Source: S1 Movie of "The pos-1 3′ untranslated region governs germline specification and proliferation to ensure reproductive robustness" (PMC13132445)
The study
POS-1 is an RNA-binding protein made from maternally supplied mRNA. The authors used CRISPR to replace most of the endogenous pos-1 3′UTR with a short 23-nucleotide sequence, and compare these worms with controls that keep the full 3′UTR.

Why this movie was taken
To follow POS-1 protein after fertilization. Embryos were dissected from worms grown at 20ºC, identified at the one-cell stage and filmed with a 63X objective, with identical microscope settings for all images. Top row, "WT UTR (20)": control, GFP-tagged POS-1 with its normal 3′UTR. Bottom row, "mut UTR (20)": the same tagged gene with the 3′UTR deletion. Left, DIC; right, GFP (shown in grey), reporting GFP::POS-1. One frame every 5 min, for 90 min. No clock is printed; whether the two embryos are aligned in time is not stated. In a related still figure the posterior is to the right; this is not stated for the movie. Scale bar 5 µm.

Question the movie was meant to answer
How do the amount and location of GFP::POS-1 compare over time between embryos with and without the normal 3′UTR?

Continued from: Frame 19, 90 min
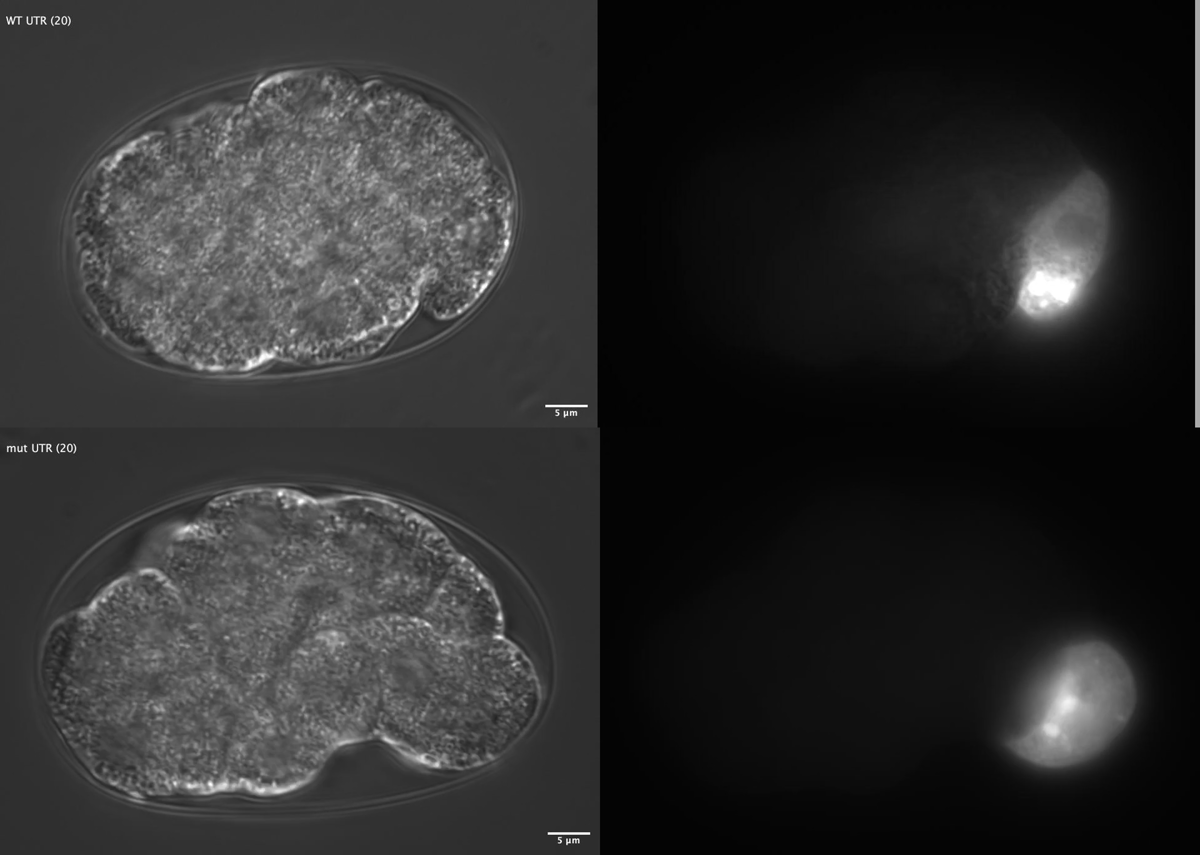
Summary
The early embryo builds its germline by repeated asymmetric divisions in which POS-1, made from maternal mRNA, is concentrated in one daughter and lost from the other. At 0 min both zygotes already carry a little over twice as much POS-1 posteriorly as anteriorly, but the mutant's signal is about three times the control's. By 15 min P1 has inherited most of it, and the whole control embryo gains about 60% in signal, probably through new translation, while the mutant shows no rise. By 25 min P2 is the brightest cell, EMS intermediate and the AB daughters dimmest, and the AB daughters have begun to dim. P2 then polarises and forms P3 beside the E lineage, by 35 min in the control and by 45 min in the mutant. C, E and MS dim over about 10 to 15 min while P3 stays bright, consistent with somatic degradation, so by 65 min POS-1 is nearly confined to P3. Its puncta, probably P granules with P-body-like condensates attached, have gathered toward E. Control P3 yields P4 and D by 70 min; in the mutant no such division is resolved by 90 min.

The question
The movie answers partly: clearly for location through P3, less securely for amount. Without most of its 3′UTR, POS-1 is far more abundant at 0 min, and its AB and EMS cells start brighter. The difference narrows to about a third in P2 at 25 min, and P3 cells look similar at 50 and 65 min, the mutant's slightly dimmer. The UTR therefore appears to restrain POS-1 early, probably by limiting translation, and control POS-1 catches up. Posterior enrichment, germline inheritance and somatic loss proceed in both. At 90 min control P4 is brighter, and saturates the display, but the stages may differ. In the companion 25ºC movie the mutant also starts brighter, but the control overtakes it by P2 and ends far brighter. One embryo per genotype, bleaching and focus prevent quantitative conclusions, and mRNA abundance was not measured.

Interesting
1. The mutant's early excess disappears by P3, and at 25ºC it reverses clearly. Simple buffering by turnover would predict convergence, so the reversal favours the deleted UTR also supporting later synthesis or mRNA persistence, though temperature or embryo differences could contribute. The convergence is fairly clear in this pair; its cause is unknown. A photoconvertible POS-1 tag could separate old from new protein, and pos-1 single-molecule FISH would measure mRNA.

2. Control D still holds visible POS-1 at 90 min, about 20 min after birth: it lost about a third in ten minutes and then levelled off, whereas control MS lost about two thirds in 15 min. D may degrade POS-1 weakly, and P4's glare could add signal. I am only moderately sure, and this may not be special to D, because C also stays visibly labelled for about 25 min in the 25ºC control. Confocal time courses with and without ZIF-1 would test this.

3. The mutant divides later in this movie, and its P3 puncta look larger at 65 min. Neither is secure as an effect of the UTR: in the 25ºC movie the mutant divides earlier than its control, and here the control's puncta were as intense at 60 min. Embryo variation, cell-cycle stage and focus are the likelier causes. Many stage-matched embryos with PGL-1 and P-body markers would tell.

